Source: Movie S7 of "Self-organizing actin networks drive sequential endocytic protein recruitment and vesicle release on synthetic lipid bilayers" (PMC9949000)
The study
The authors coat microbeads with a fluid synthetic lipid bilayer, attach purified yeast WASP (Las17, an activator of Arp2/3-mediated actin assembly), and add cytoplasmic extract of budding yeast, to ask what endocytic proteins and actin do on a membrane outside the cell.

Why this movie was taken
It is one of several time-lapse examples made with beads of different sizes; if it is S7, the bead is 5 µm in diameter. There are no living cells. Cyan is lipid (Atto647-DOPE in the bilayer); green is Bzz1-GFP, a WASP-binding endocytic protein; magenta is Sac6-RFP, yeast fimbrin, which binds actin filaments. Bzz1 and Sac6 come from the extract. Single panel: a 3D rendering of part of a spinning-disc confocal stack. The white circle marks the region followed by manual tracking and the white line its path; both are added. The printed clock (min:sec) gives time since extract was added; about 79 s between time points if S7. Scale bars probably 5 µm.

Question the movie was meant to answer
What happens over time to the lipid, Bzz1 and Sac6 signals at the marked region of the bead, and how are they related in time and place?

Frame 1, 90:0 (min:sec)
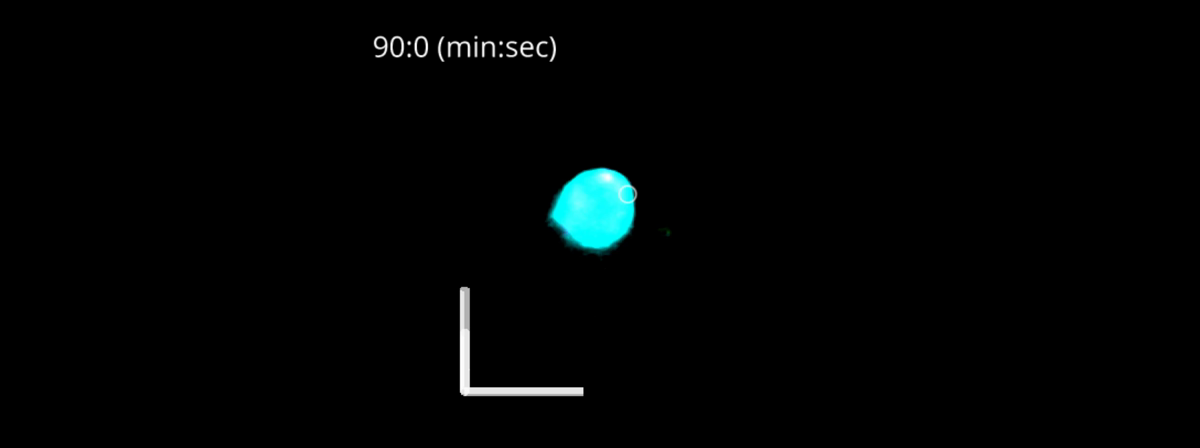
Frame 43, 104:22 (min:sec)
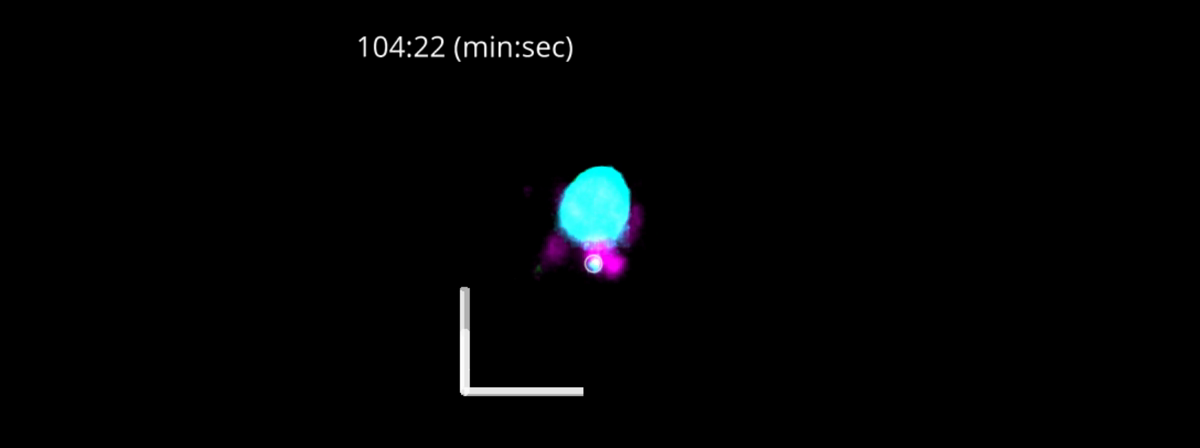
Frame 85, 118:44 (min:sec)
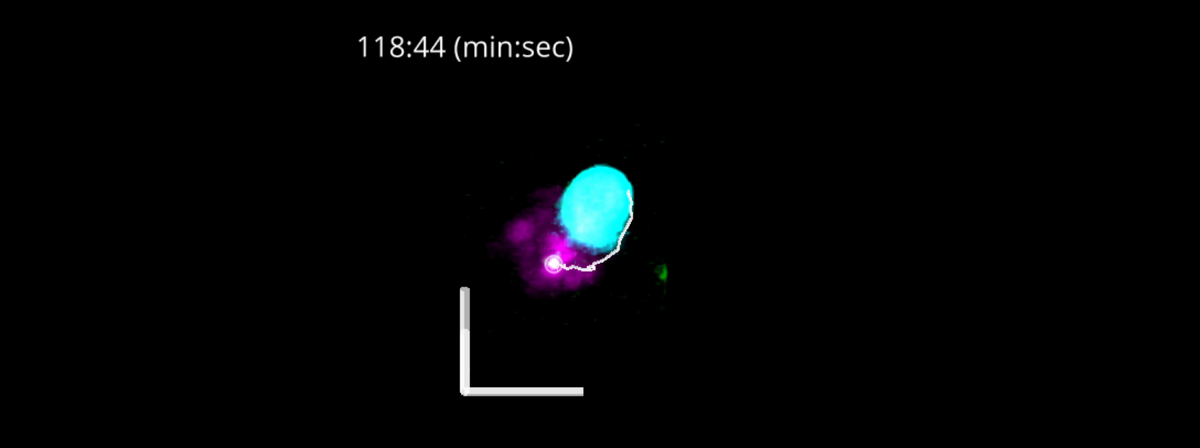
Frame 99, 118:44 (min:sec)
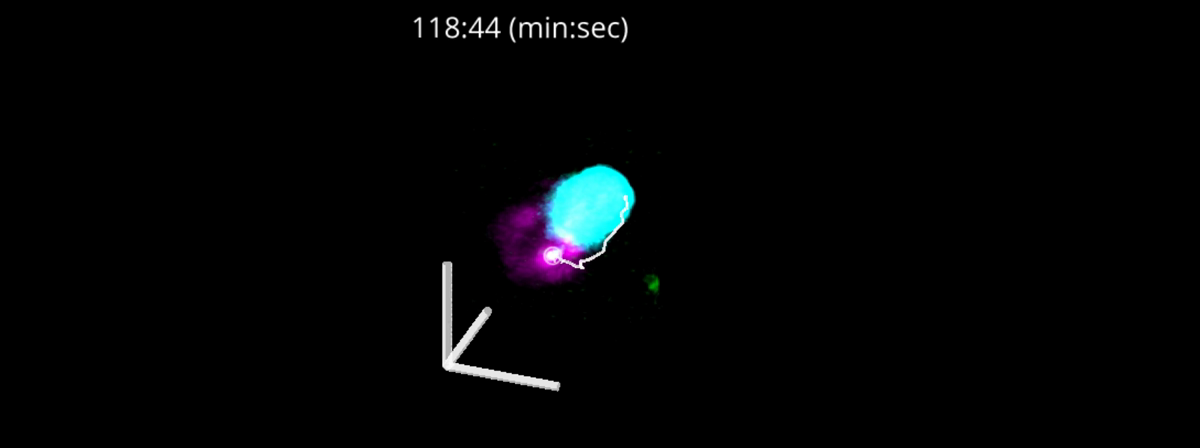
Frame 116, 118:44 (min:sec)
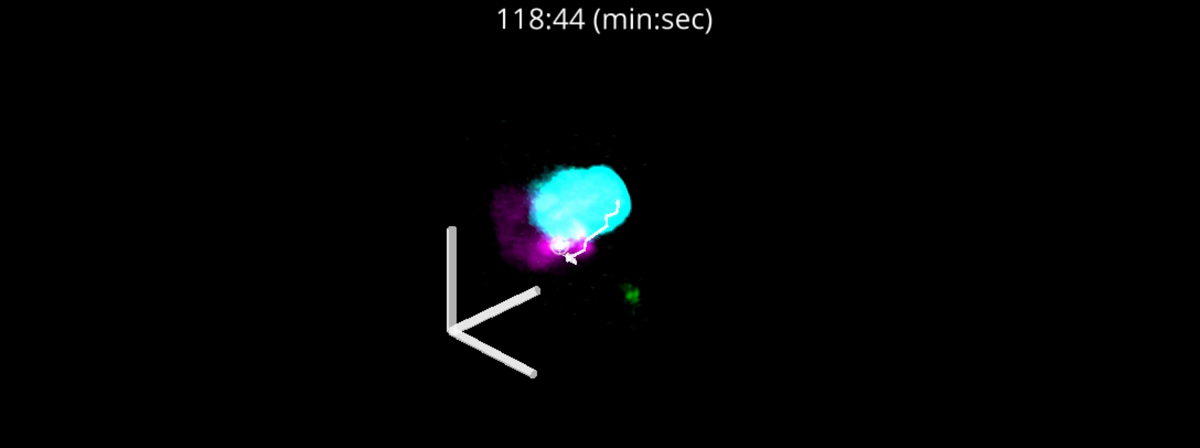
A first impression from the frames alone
Sac6-bound actin comes first, then a compact lipid spot leaves the bead and stays embedded in the actin. Seen: Sac6 reaches the marked site by about 92-94 min, lipid bulges beside it at about 98 min, a compact spot sits at the bead margin by 102 min, and it lies outside with Sac6 in the gap by 104 min. At 118:44 the turned views keep a wide Sac6-filled gap (about 2 micrometres if the bars are 5 µm) with no resolved lipid strand. Known: Las17 activates Arp2/3, and branched actin deforms membrane in yeast endocytosis. Inference: actin may displace, and perhaps detach, membrane with no cell present and with the spot moving away from the bead. Order does not prove cause, and a dim tether is not excluded.

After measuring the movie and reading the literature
Lipid spot leaves bead within actin: already published
On a lipid-coated bead in yeast extract, a small lipid spot rides around the bead edge with a growing actin clump and then moves outward inside it; this is an event the authors already plot as actin-driven vesicle release, although in this one event their displacement curve starts to rise about five minutes before the spot moves outward.

What cannot be settled comes first: these files contain no actin-inhibited or WASP-free movie and no bleaching test, so neither cause nor complete scission can be tested in the pixels.

A bead carrying a fluid lipid coat and yeast WASP sits in yeast extract. Actin, seen through Sac6, gathers on it, and a compact piece of lipid ends up outside the bead within the actin. The first reader saw this correctly in outline. The movie is S8, a 2 µm bead, not S7.

Measured from the bead centre, the site stays at 33-38 px until 100 min, reaches 49 px at 102.3 min and 72 px at the end, about 1.6 µm outward if the bar is 5 µm. Sac6 fills the line between bead and spot. Turned views give a projected gap of 2.1-2.6 µm.

Three parts of the account need correction. Sac6 is not locally highest at the circle before the spot appears: neighbouring bead surface is brighter until 98 min. The bulge at 98 min is gone at 100 min, so its identity with the later spot rests on manual tracking. And the gap holds a second, smaller lipid spot; the authors' montage shows two dots from 104:39. With saturated display, and a bright-tipped tubule still joined to a bead in Fig S3, a dim tether stays a serious rival.

Between 95 and 101 min the site swings about 75 degrees around the bead with almost no outward motion. The authors measure displacement from the starting position, so their curve, shown in Figs S4 and S5, rises from about 96 min, roughly five minutes before outward departure. I looked for this in the three other budding movies and found it in none: angles stay within about 10 degrees in S5, 4 in S6 and 8 in S7. It is a caution for one event of four and does not challenge their mean of 37. Whether the bead turned or actin dragged lipid sideways is open.

Outward movement of lipid inside Sac6 is clear in S5 and S6 and weak in S7. The paper's counts fall five-fold with latrunculin A or without scWASP, but not to zero, and its EM agrees. That supports actin-dependent displacement of bead lipid.

The finding is the paper's own headline, plotted for this same event. PMC5915599 is the nearest other paper opened: there actin growth alone bent membrane without fission. The finding is real, only partly as described, and not new.

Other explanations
1. Still tethered by a thin tube below display threshold, the second spot being part of it: about 35%. For: Fig S3A tubule with a bright tip; second spot in the gap; clipped display. Against: green 0-1 between the objects in several frames; two separate dots in the authors' montage. Needs bleaching of the spot or raw stacks; not available.
2. Vesicle from solution or a pre-existing bleb that stuck to actin: about 12%. For: no spot visible in the circle at 90-97 min, bulge gone at 100.3 min, free lipid drifts by at f79, non-zero controls. Against: first seen at the bead margin at 101-102 min; S5 and S6 show outward movement from a marked bead site; five-fold lower rates in controls.
3. Turning or sweep counted as budding: supported for 95-101 min in this event only (1 of 4 movies); it cannot produce the later radial separation.
4. Display gain or fading makes the spot visible: under 5%; it is present at every later time point and in the authors' montage.

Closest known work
PMC9949000 (source, opened): same event, same interpretation. Left as new: only the split of movement into round-the-bead and outward parts, in 1 event.
PMC10235984 (its PNAS version): attempted, not in the open collection, so unread; it may differ.
PMC5915599 (opened by passages): actin polymerised inside giant vesicles bends membrane; growth alone did not cause fission, adding non-muscle myosin II did. Same question, minimal proteins, other geometry.
PMC5576516 (abstract only): friction-driven scission of BAR-scaffolded tubes, a mechanism of the kind the source suggests; no actin network releasing vesicles from a bead.
PMC12499385, PMC11648614 (openings only): actin or N-WASP on reconstituted membranes; no vesicle release in the openings.

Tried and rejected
Automatic ring tracking failed in actin-rich frames; used only up to 100.3 min, where the overlay checks out. From f37 I re-centred on the lipid spot from hand seeds; f35 is a hand position. Rigid turning of the whole Sac6 pattern, tested by angular cross-correlation: shifts do not match the spot step by step (40 degrees against 8 at 98-99 min) and a secondary clump moves less, so simple in-plane turning is not proven. The sweep was looked for in S5, S6 and S7 with the same ring tracker, checked by overlay for S6 and S7, and not found; S7 used a fixed, hand-set bead centre because two beads are fused. Bzz1 cannot be read here, as green merges with saturated cyan. First crops of S5 and S6 cut off the site. Some turned-view gap values locked on scale bars, text or an overlapping bead and were not used.

